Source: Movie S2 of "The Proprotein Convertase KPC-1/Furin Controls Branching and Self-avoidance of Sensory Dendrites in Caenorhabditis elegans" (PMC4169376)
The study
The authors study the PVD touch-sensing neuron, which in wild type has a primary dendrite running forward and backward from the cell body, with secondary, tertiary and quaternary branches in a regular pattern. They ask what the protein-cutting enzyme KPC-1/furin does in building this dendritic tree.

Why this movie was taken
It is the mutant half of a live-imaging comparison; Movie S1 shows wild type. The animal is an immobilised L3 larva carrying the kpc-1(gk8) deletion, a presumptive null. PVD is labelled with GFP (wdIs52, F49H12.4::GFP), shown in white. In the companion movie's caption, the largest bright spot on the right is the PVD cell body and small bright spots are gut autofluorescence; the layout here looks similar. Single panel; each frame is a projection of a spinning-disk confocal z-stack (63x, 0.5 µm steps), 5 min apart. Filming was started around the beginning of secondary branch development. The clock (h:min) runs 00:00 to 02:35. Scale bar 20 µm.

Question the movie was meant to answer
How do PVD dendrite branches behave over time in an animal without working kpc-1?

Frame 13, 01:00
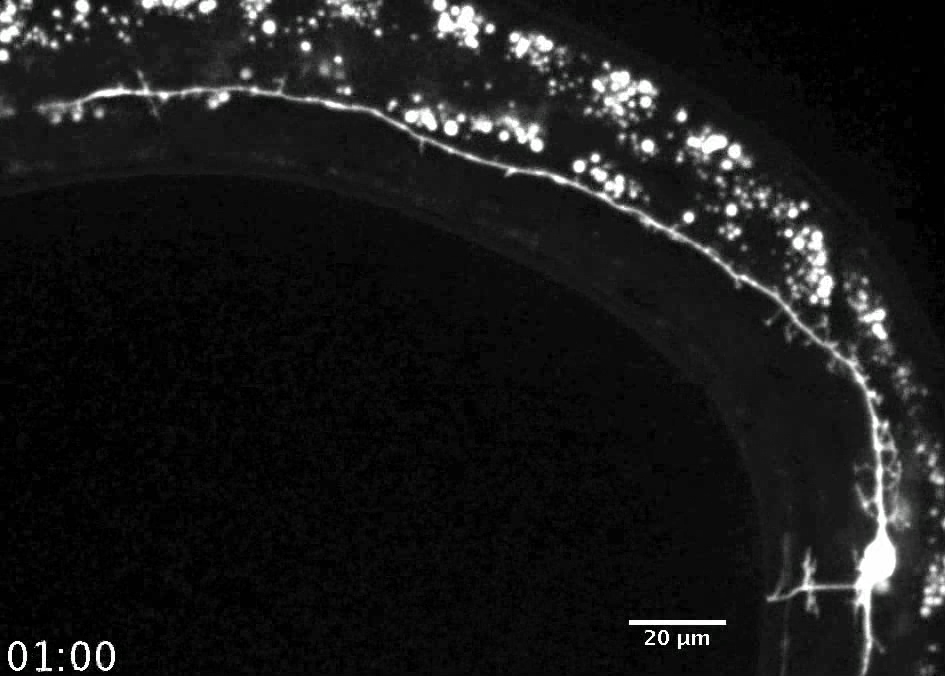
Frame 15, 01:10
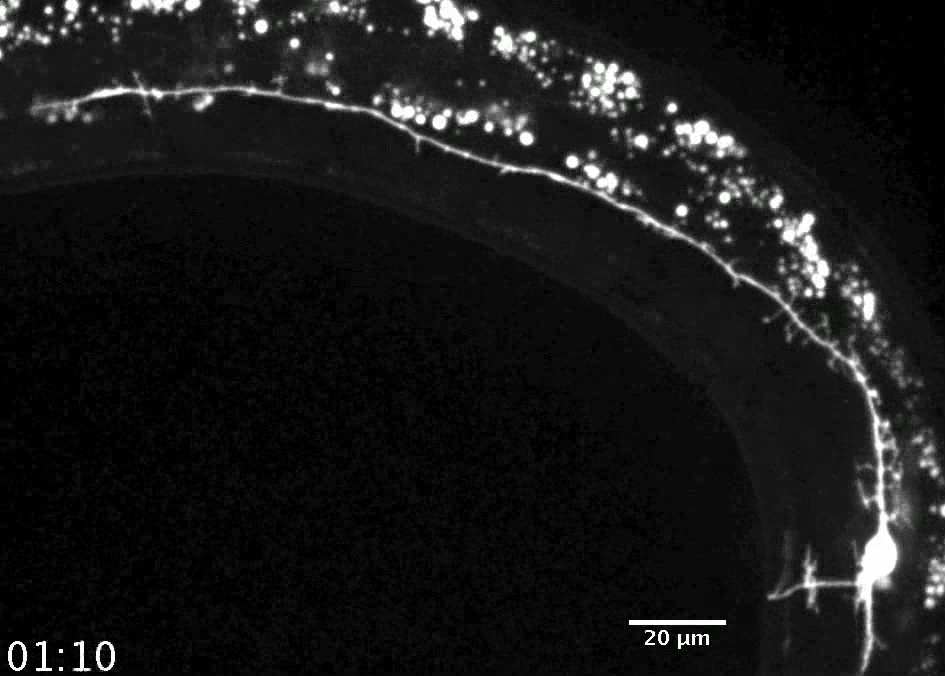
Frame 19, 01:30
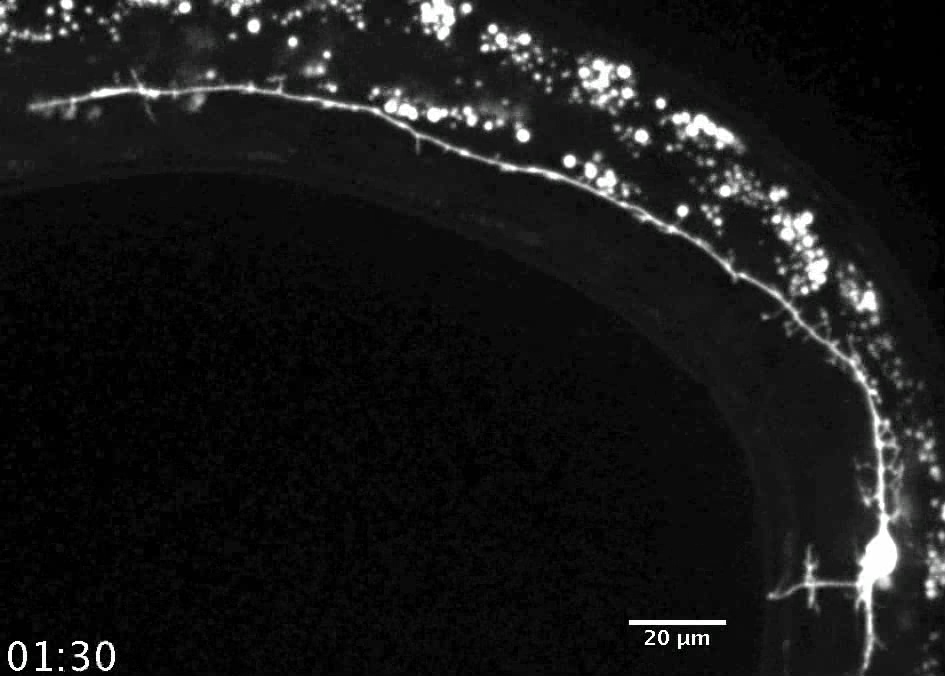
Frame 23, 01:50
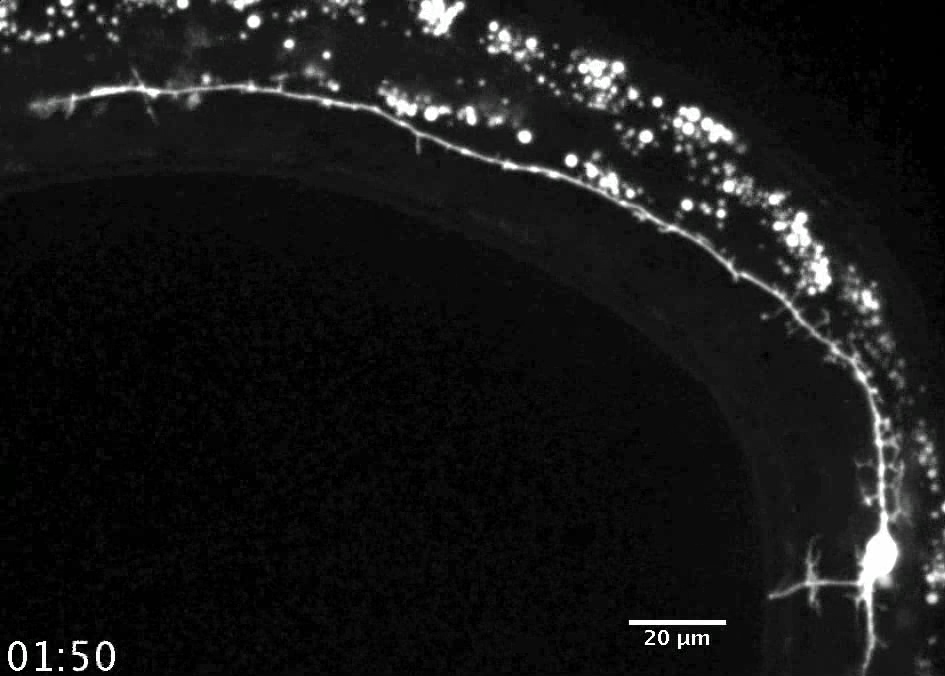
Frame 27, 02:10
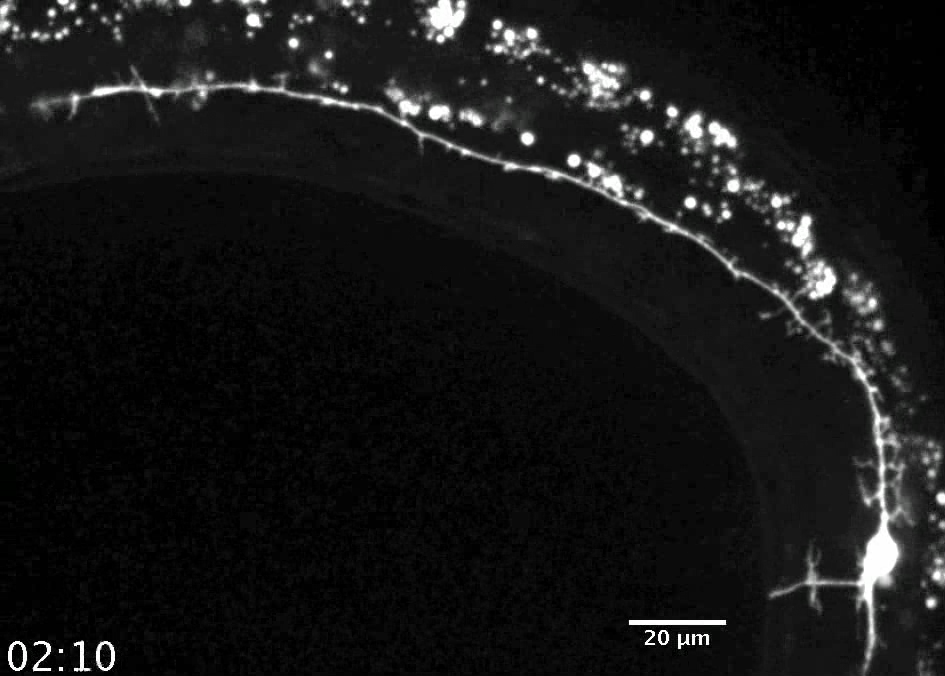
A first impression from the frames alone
A secondary forks and turns parallel to the primary about 4 µm out, as if running the tertiary programme in the wrong place. Seen: a plain stub broadens at frame 13, is a Y by frames 14-15, and by about frames 17-19 carries an arm of about 2.5 µm parallel to the primary, which persists to the end. Established: wild-type secondaries turn and branch at the muscle edge, guided by SAX-7 and MNR-1 acting through DMA-1. Inference: the tip may be reading skin cue near the primary or seam cells as a tertiary line. This would make the mutant defect a misplaced turning decision as well as lost reach. It is the one place where the whole sequence of extending, forking and turning is seen.

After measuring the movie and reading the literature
Mutant nerve branch forks close to its parent
In one worm lacking the enzyme KPC-1, one short side branch of a touch neuron grew a sideways arm about 2.7 µm from the main branch and kept it for over an hour, which is a typical example of the "ectopic tertiary" branches that the source paper already names, counts and measures.

The event is real, but it is one branch in one animal. On the gut-facing side of the distal primary dendrite, a stub with a slightly knobbed tip stands about 3.6-3.8 µm tall for the first hour. At frame 13 it carries a left arm, at frame 14 it is a Y, and by frames 16-17 a T. The arm, 1.9-2.9 µm long and within about 30° of parallel, lasts to the end about 2.7 µm from the primary. The left-arm band rises from 12.7±8.4 to 71.2±13.1 grey levels, while a sham band stays at 2.5. Drift near frames 13-15 makes the onset less certain than the persistence. Of five clear distal branches, only this one forks. Near the cell body, arms and loops 3-5 µm out exist from frame 1, so this is not the only early turn.

Several checks went against a stronger reading. The stub rose about 0.4 µm/h before forking, so it had slowed, not stopped. Wild type is not free of near-primary parallel runs: Movie S1 has at least one, though its secondaries generally turn 7-10 µm out. An automatic mutant-to-wild-type comparison failed its positive control, and its ratios showed no clear mutant excess.

The source paper already reports the structure. The Movie S2 caption names "frequent ectopic short tertiary branches". Figure 4D counts about 23 per 100 µm in kpc-1(gk8) against 2-3 in control. Figure 5 gives mean lengths of about 4 µm for kpc-1 secondaries and 2.8 µm for ectopic tertiaries, so this stub and arm are typical.

The cause is not seen here: there is no cue, seam or receptor marker and no 3D stack. In print, Dong et al. 2016 (PMC4811766) show kpc-1 secondaries held in a SAX-7-rich zone at the seam cells by excess DMA-1, freed by removing ligand or receptor. That probably explains the short reach. It explains the turn less well: in Figure 4D, ectopic tertiaries are as frequent without mnr-1 or sax-7, and only loss of dma-1 lowers them. Ligand-free DMA-1 is known to drive disordered branching. The idea of a tertiary programme reading misplaced cue is therefore no better than branching that needs the receptor alone.

What is left as new is a single filmed fork of a known structure. It scores low.

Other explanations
1. DMA-1-driven branching that needs no ligand, the parallel direction being incidental: about 50% for the turn itself. For: Fig 4D genetics; ligand-free receptor drives disordered branches (PMC12680191; PMC13246438). Against: the arm lasts about 75 min, and ligand binding is reported to stabilise branches. One arm cannot decide.

2. Overlying process or gut granule in projection: about 4%. Against: the arm is linear, moves with the stem, starts at its tip and passes through Y and T. No stack to close this.

3. Focus or drift unveiling an existing arm at frames 13-15: about 8%. For: drift then. Against: whole-stack projections, stem seen equally before and after, intermediate shapes.

4. An early turn that wild type also makes: about 5%. For: at least one near-primary run in Movie S1, and control animals have about 2-3 ectopic tertiaries per 100 µm. Against: the Movie S1 branch went on outward; this one did not in 155 min.

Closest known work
Nearest: PMC4169376 (source, opened): same movie, same structure, named, counted and measured. Left as new: only the frame-by-frame fork of one branch.

PMC4811766 (opened, eLife 2016): kpc-1(gk8) secondaries trapped in the SAX-7-rich zone at the seam cells; DMA-1 raised; released by loss of sax-7, mnr-1 or dma-1; trapped again by SAX-7 in seam cells. Same mechanism the reader proposed. Differs: the passages read concern trapping, not a filmed turn.

PMC13246438 (opened, 2026): time-lapse of kpc-1(null) secondaries with short filopodia that retract. Differs: no lasting T arm in the passages read.

PMC12680191 (opened, 2025): ligand-free DMA-1 drives disordered branching; ligand stabilises. Different mutant.

PMC10546877 (opened, 2023): kpc-1 null trapped near the primary; high MNR-1 gives the same tree.

PMC11333003: search listing only.

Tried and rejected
Automatic ridge-orientation count of both movies: discarded, because the wild-type pass missed most plainly visible secondaries and so failed its positive control. Its parallel-to-perpendicular ratios (mutant 1.32 and 2.37, wild type 1.67 and 1.94) would not have favoured a mutant-specific excess either.

"Stalls, then turns": weakened, since the stub rose slightly before forking. "The one place" with an early turn: rejected. The 4 µm turn distance: corrected to about 2.7 µm. A misplaced SAX-7/MNR-1-read tertiary line: lowered by Fig 4D. First aligned crops cut off the branch top, redone; the straightened f32 image with kinks was redone in a check.

